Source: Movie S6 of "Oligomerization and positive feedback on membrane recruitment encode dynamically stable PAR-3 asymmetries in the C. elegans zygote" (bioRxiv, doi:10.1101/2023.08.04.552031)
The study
The authors use near-TIRF imaging, single-molecule tracking and modelling in one-cell C. elegans embryos to study how the membrane scaffold protein PAR-3, which forms oligomers, is distributed along the anterior-posterior axis.

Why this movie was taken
It tests the roles of other anterior polarity proteins during maintenance phase (mitosis, after polarity is first established). Grey signal is endogenously tagged PAR-3::GFP at the cell surface; bright spots are PAR-3 oligomers. Four embryos from par-1/+ mothers (the study's control background) are shown side by side, left to right: control, cdc-42(RNAi), par-6(RNAi), and par-6(RNAi);mrck-1(RNAi). MRCK-1 is a kinase that activates myosin II; it is co-depleted to separate effects of cortical flow. Orientation is not stated; anterior is conventionally left. Time zero is the onset of maintenance phase. The printed clock runs 0 to 79 sec over 80 frames, but may count frames: methods give 3 s intervals, or about 4 min. Stated time compression 90:1. No scale bar is visible in the frames supplied.

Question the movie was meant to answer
How do the amount, size and position of PAR-3 spots behave over maintenance phase in each condition, and do the conditions differ?

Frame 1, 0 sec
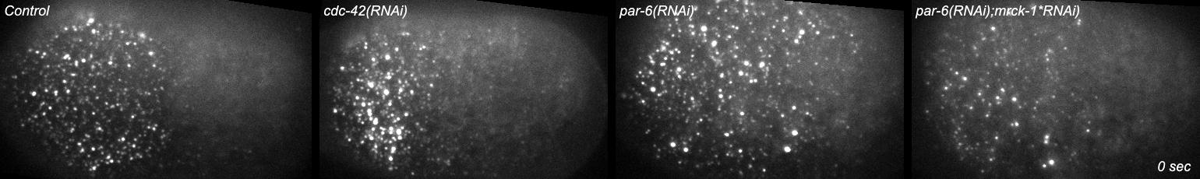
The one-cell worm embryo is holding the polarity it has just established. PAR-3 binds the membrane and self-assembles into oligomers; from other work, actomyosin flow during establishment carries these anteriorly, and posterior PAR-1 phosphorylates PAR-3 to oppose its assembly. PAR-3 helps load PAR-6 with the kinase PKC-3 onto the membrane, where CDC-42 binds PAR-6 and supports PKC-3 activity that excludes posterior PARs. CDC-42 also works through MRCK-1 to activate myosin. The experiment asks whether PAR-3 oligomers need these partners to keep their amount, size and position once establishment flow has ended, with MRCK-1 loss helping to separate chemistry from transport.

All four embryos begin asymmetric, so PAR-3 has been polarized even in the depleted embryos. The control's many oligomers fill the presumed anterior half and stop quite abruptly near mid-cell. In cdc-42(RNAi), PAR-3 is packed into a narrower anterior zone, where very bright spots, some touching, suggest large or crowded oligomers, with faint spots beyond. The par-6(RNAi) embryo carries large spots spread further toward the posterior, while par-6;mrck-1 has fewer, mostly dimmer ones with a graded edge. With one embryo each, these starting differences could partly reflect differing establishment or imaging depth.

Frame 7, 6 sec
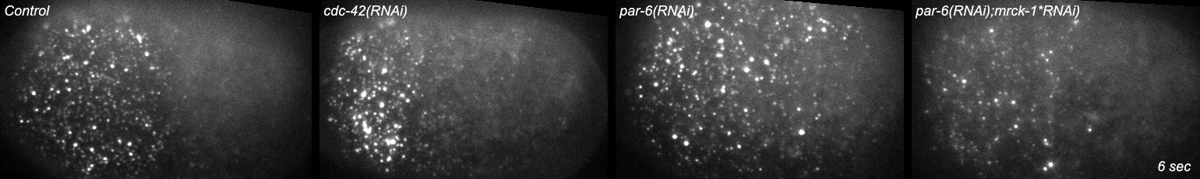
PAR-3 asymmetry holds in all four embryos as maintenance begins, probably because the largest oligomers stay bound: many can be followed individually throughout. This spans 6 s by the printed clock, or about 18 s if it counts 3 s frames. From other work, slow dissociation from the membrane lets an asymmetry made by flow outlast it [PMC10238861].

Transport already differs. In cdc-42(RNAi), neighbouring spots drift together around the embryo's short axis, and about half as fast anteriorly, suggesting the cortex is carrying them. Some draw closer until their signals join, which could be crowding or fusion; one view cannot separate these. Rotation of the whole embryo could contribute. In par-6(RNAi), oligomers move toward the posterior instead, roughly 0.2% of the embryo's length per clock unit and about twice that in the posterior half, as if the cortex were stretching that way. Control and par-6;mrck-1 oligomers show little comparable net drift. One very bright posterior par-6(RNAi) spot blurs into a faint halo beside a surviving neighbour, so it probably left the near-TIRF layer rather than disassembling. It is too early to call changes in total PAR-3.

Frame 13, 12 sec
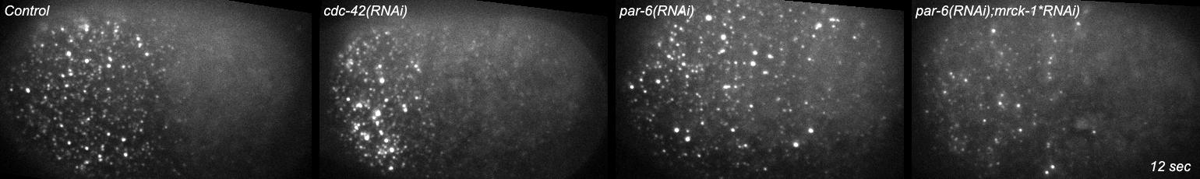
Large PAR-3 oligomers still preserve each embryo's asymmetry, but they are already disappearing at different rates. Bright spots have fallen by over a quarter in par-6;mrck-1, nearly a fifth in par-6(RNAi) and about an eighth in cdc-42(RNAi), and hardly at all in the control, so early loss is steepest without PAR-6. In cdc-42(RNAi), some of the brightest assemblies have faded and crowded groups have loosened, while several large oligomers survive as trackable spots. Net loss of subunits is plausible, although bleaching, declustering or small focus changes could contribute.

The cdc-42(RNAi) oligomers keep drifting steadily together around the short axis with a weaker anterior component, which supports carriage by the cortex or rotation of the embryo over diffusion. Control oligomers now drift slightly anteriorly and sideways, opposite to cdc-42(RNAi), so weak residual flow may persist there. The par-6(RNAi) oligomers keep moving posteriorly, fastest in the posterior half. The par-6;mrck-1 spots barely move, as expected if MRCK-1-driven contractility is missing.

In par-6(RNAi), the large posterior oligomer that had blurred out returns on the same path, first diffuse, then sharp within a frame or two. It re-entered the near-TIRF layer, so abrupt fading need not mean disassembly.

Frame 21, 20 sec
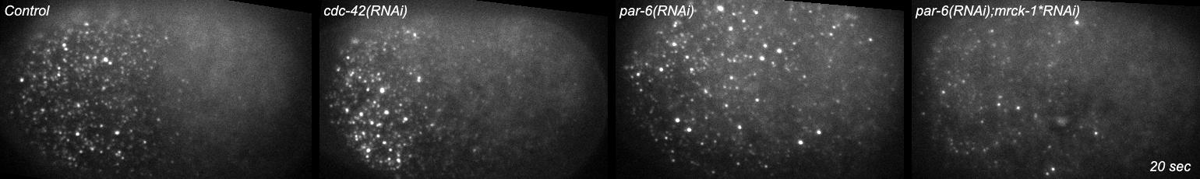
PAR-3 oligomers stay polarized, but the large assemblies are breaking down at rates that depend on genotype. About half the bright spots are gone in par-6;mrck-1 since clock 0, a third in par-6(RNAi), a quarter in cdc-42(RNAi) and a sixth in the control. In cdc-42(RNAi), the largest crowded assembly resolves into separate, dimmer spots, and others shrink, while the isolated bright oligomer anterior of mid-cell persists almost unchanged. So some loss reflects neighbours separating and some probably reflects subunits leaving faster than cytoplasmic PAR-3 replaces them. A posterior-side pair instead draws together, so crowding is not simply relaxing. Bleaching or focus may contribute in every embryo.

The cdc-42(RNAi) spots still move together around the short axis, but their anterior drift has stopped and those nearer mid-cell begin to creep posteriorly. Control spots strengthen their opposite sideways drift, besides their slight anterior shift. The par-6(RNAi) oligomers keep moving posteriorly, most of all in the posterior half, where they hardly move sideways while anterior ones do; this shear points to local cortical flow rather than the whole embryo turning. Surviving par-6;mrck-1 spots hardly move, consistent with weakened contractility.

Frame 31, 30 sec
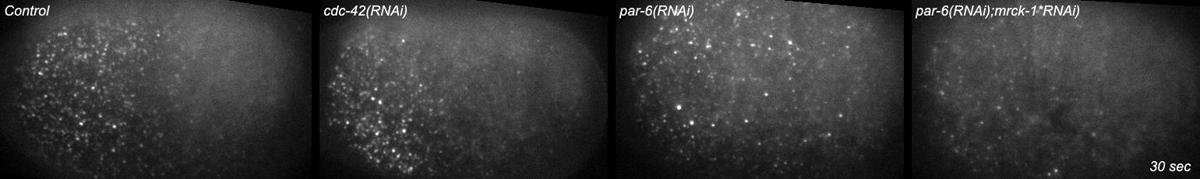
PAR-3 oligomers are now shrinking in all four embryos, so the loss is not specific to the depletions, but it is faster without PAR-6: roughly 60-70% of the starting bright spots remain in the control and cdc-42(RNAi), against about 40% in par-6(RNAi) and 30% in par-6;mrck-1. Control spots are clearly dimmer and smaller, yet still numerous and bounded near mid-cell. In cdc-42(RNAi), most large assemblies have faded to small spots within the same narrow anterior zone, leaving a few bright ones. In par-6(RNAi), large oligomers thin out, while par-6;mrck-1 retains mostly faint anterior spots. The diffuse haze fades much less, so bleaching alone seems insufficient; subunits are probably leaving faster than they rebind. In other work, PLK-1 phosphorylates PAR-3 and disperses its clusters as mitosis begins [PMC7859328], a plausible shared cause. Defocus could contribute.

Position is better preserved than size, so asymmetry does not depend on the largest oligomers alone. In cdc-42(RNAi), spots nearer mid-cell creep posteriorly while those closer to the anterior pole do not, so the cap is loosening by local cortical movement besides any whole-embryo rotation. Surviving par-6(RNAi) spots still creep posteriorly.

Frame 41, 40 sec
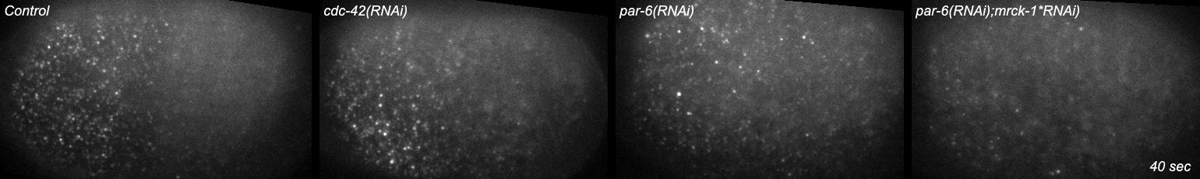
PAR-3 oligomers keep shrinking in every embryo, but visible asymmetry now differs. Control spots are dimmer yet still numerous and bounded near mid-cell, and the cdc-42(RNAi) cap remains anterior. The par-6(RNAi) embryo retains a few bright oligomers in a sparse, widely spread population, and par-6;mrck-1 has so few faint spots above its haze that polarity is hard to see. Probably PAR-6 and its partners help preserve the pattern when oligomers are small, although par-6;mrck-1 began with fewer and defocus would hide weak spots.

In cdc-42(RNAi), the sideways drift has largely stopped and some oligomers creep posteriorly. Two bright neighbours swing around each other without merging, so local cortical movement is likely and proximity alone does not cause fusion. In par-6(RNAi), a mid-cell oligomer moves posteriorly while a bright anterior one moves only sideways, consistent with cortical stretching rather than uniform translation. Weak anterior drift persists in the control.

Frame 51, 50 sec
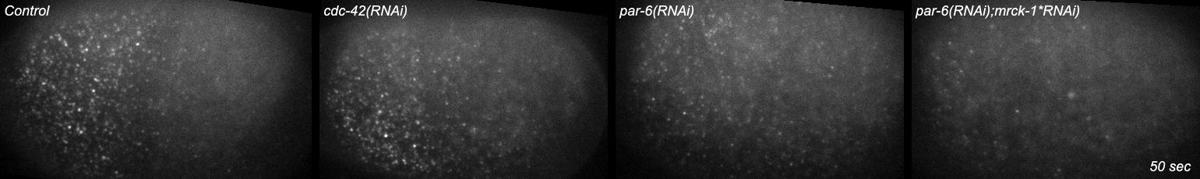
PAR-3 asymmetry persists best in the control and cdc-42(RNAi), while loss of PAR-6 leaves progressively fewer large oligomers. Control spots no longer decline: they stay numerous and bounded near mid-cell, and a few are brighter than before. Assembly and loss may be approaching balance, though some spots appear or vanish too quickly to distinguish assembly from overlap or entry into the near-TIRF layer. The control's anterior drift has reversed: its oligomers now creep together slowly toward mid-cell, so anterior transport is not what holds the boundary in this interval.

The cdc-42(RNAi) embryo dims only slightly, by well under a tenth in summed spot brightness, and its small oligomers keep the anterior cap. In par-6(RNAi), bright spots fall by more than a third: the bright anterior oligomer holds its place along the embryo, then fades, and the others dim too, leaving many weak spots with only a shallow anterior bias. Fading in place argues for subunit loss rather than transport, although defocus could contribute. In par-6;mrck-1, faint anterior spots remain; a broad, stationary mid-cell patch looks too diffuse to count confidently as a new cortical oligomer.

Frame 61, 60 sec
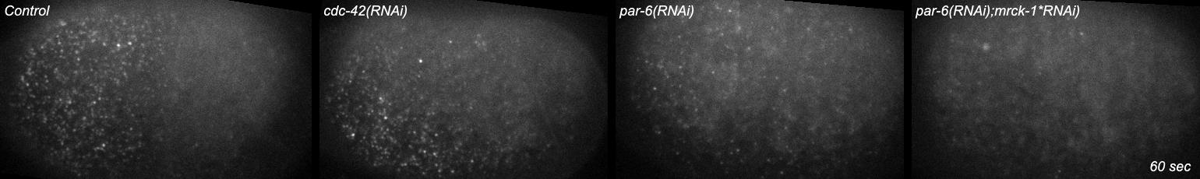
PAR-3 is now mostly in small oligomers whose pattern depends on genotype: the control and cdc-42(RNAi) embryos keep a clear anterior population, while the PAR-6-depleted embryos keep little. Control oligomers remain small, numerous and bounded near mid-cell, losing only about a tenth of their summed brightness, so assembly nearly balances disassembly. They still creep slowly toward mid-cell and drift sideways, yet the boundary does not move, which suggests local gain and loss hold it.

In cdc-42(RNAi), several individual oligomers brighten, but the cap as a whole keeps dimming by about a tenth, so these are probably focus changes or subunit exchange within a net loss. One bright oligomer persists, moving with its neighbours slowly sideways and posteriorly. Another, dim but trackable near mid-cell, brightens abruptly at the end; that is faster than gradual growth would predict, so overlap or a change in membrane depth is likely.

The par-6(RNAi) embryo retains scattered, mostly weak spots with only a shallow anterior bias. In par-6;mrck-1, the broad mid-cell patch fades away, supporting its exclusion as a stable oligomer, a similar bright patch flashes up anteriorly at the end, and haze dominates. Both fit PAR-6 helping maintain the PAR-3 boundary without strong CDC-42 dependence, though depletion may be incomplete.

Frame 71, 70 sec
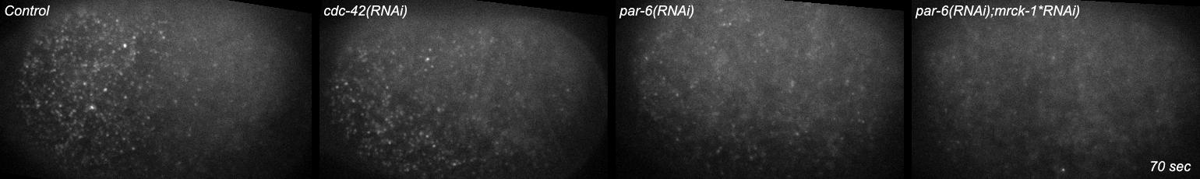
The control and cdc-42(RNAi) embryos now diverge: control PAR-3 holds level, while the cdc-42(RNAi) cap loses about a third of its remaining bright spots. In the control, most small spots can be followed only briefly, though a minority persist, yet the population stays dense anteriorly and ends near mid-cell. Subunits and small oligomers probably exchange while assembly remains favoured anteriorly, so the boundary may depend more on turnover than on lasting oligomers. A few control spots become brighter late in the interval, which could be local growth or overlap. Control oligomers still creep toward mid-cell, against the direction that would concentrate them.

The cdc-42(RNAi) embryo keeps an anterior cap of small oligomers, dimmer than the control's and with a softer edge that reaches slightly farther back than at clock 0. Its mid-cell spot that brightened abruptly is lost within about two clock seconds, which favours overlap or changing membrane depth over stable assembly.

In par-6(RNAi), weak scattered spots keep only a shallow anterior bias. In par-6;mrck-1, faint anterior spots fade into haze and one small spot appears toward the posterior side, so no convincing PAR-3 polarity remains visible. This strengthens the case for PAR-6 in maintenance, although focus still limits counts.

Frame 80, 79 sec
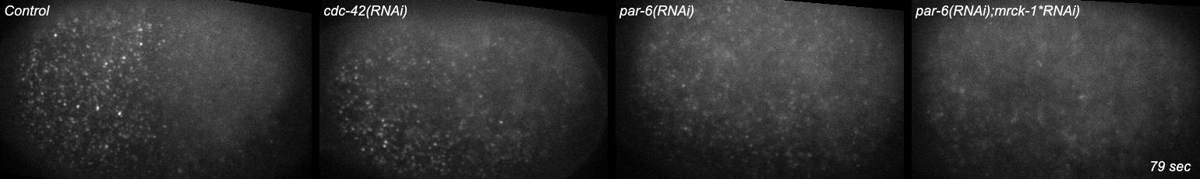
PAR-3 asymmetry ends the movie as a sustained pattern of small oligomers in the control, still bounded near mid-cell, and as a weaker anterior cap in cdc-42(RNAi). Several control spots brighten late and summed spot brightness rises slightly, so assembly probably balances or slightly exceeds loss. One bright control oligomer can be followed throughout, brightening as it edges about 2% of the embryo's length toward mid-cell, in the same direction as its neighbours. Anterior flow is therefore not visibly replenishing the pattern.

The cdc-42(RNAi) cap dims further, with only a partial rebound in the last frames, and its edge stays soft. In par-6(RNAi), weak spots are nearly uniform. In par-6;mrck-1, the posterior-side spot disappears, and a mid-cell spot flares for about one clock second, too briefly to count as stable assembly.

Overall, PAR-3 oligomers shrink in every embryo, but asymmetry survives better without CDC-42 than without PAR-6: about 45% of the starting bright spots remain in the control, a quarter in cdc-42(RNAi) and only a few percent in either PAR-6-depleted embryo. PAR-6 probably supports local maintenance, although single embryos, different starting patterns and focus limit that conclusion, and MRCK-1's contribution to PAR-3 maintenance remains unresolved.

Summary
PAR-3 binds the membrane and self-assembles. From other work, slow dissociation lets oligomers carry forward the asymmetry made by establishment flow [PMC10238861]. All four embryos begin polarized at clock 0, with large oligomers dense anteriorly in the control, packed into a narrow cap in cdc-42(RNAi), spread further posteriorly in par-6(RNAi), and fewer and dimmer in par-6;mrck-1. Oligomers then shrink in every embryo, probably because subunits leave faster than they rebind, but the loss starts earlier and runs faster without PAR-6. By 40, about half the bright spots remain in the control and cdc-42(RNAi), a quarter in par-6(RNAi) and a tenth in par-6;mrck-1. The control then nearly levels off, bounded near mid-cell, and some spots brighten by 79. The cdc-42(RNAi) cap keeps small oligomers but goes on dimming, with a softening edge. Without PAR-6 the pattern flattens, by about 40 in par-6;mrck-1 and 60-79 in par-6(RNAi). Control drift is weakly anterior until about 40 and then slowly posterior, while the boundary stays put, which suggests local assembly and loss sustain it. The clock very likely counts 3 s frames: the control's rate of loss then matches a companion movie of the same genotype with a clock in seconds, so the movie spans about 4 min.

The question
The movie answers partly. Amount and size fall in all conditions, but at the end (79) about 45% of the starting bright spots remain in the control, a quarter in cdc-42(RNAi) and a few percent in either PAR-6-depleted embryo. Position holds in the control, persists more weakly in cdc-42(RNAi), and is nearly lost in par-6(RNAi) and par-6;mrck-1. PAR-6 therefore appears to matter more for maintenance than CDC-42 on this par-1/+ background. In the companion movie without PAR-1, cdc-42(RNAi) does flatten, by gaining posterior spots, whereas PAR-6 depletion again loses anterior ones, so PAR-1 may mask a need for CDC-42. Oligomers drift posteriorly in par-6(RNAi) from 0 to about 50, fastest in the posterior half, but hardly move in the double depletion, which still loses its pattern. Posterior drift is thus probably not required for the loss, and the difference fits MRCK-1 driving that flow. Whether MRCK-1 affects PAR-3 otherwise is unresolved: that embryo started sparse. Single embryos, possible incomplete depletion, bleaching and focus limit comparisons.

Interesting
First, PAR-3 oligomers shrink in every embryo, then the control steadies and some brighten. PLK-1, which disperses PAR-3 clusters in maintenance [PMC7859328], could drive the shrinkage. PAR-1 may add to it, since oligomers decline less in companion embryos lacking PAR-1. I am fairly sure of the shrinkage and unsure of its cause or of true regrowth. Acute PLK-1 inhibition with and without PAR-1, with spot intensities corrected for bleaching, would test it.

Second, oligomers drift together around the short axis until about 30 in cdc-42(RNAi), in the opposite direction in the control and par-6(RNAi), and hardly at all in par-6;mrck-1. In par-6(RNAi) anterior spots move sideways faster than posterior ones, so the cortex shears rather than only turning with the whole embryo. Myosin-dependent rotational flows occur during establishment [PMC4269833], but they have a fixed handedness, so the opposite directions here are unexplained. Tracking myosin, yolk granules and the eggshell together would help.

Third, the cdc-42(RNAi) cap starts narrower, with crowded bright oligomers. In other work, CDC-42 depletion increases PAR-6 clustering and shrinks the anterior PKC-3 domain [PMC5563072], so this is probably real, though one embryo cannot show it. Without active PKC-3, PAR-3 segregates into an enlarged domain and then declines and evens out in maintenance [PMC5563072], much as in par-6(RNAi) here. Filming establishment in many embryos, with and without MRCK-1, would test whether stronger compaction explains the narrow cap.

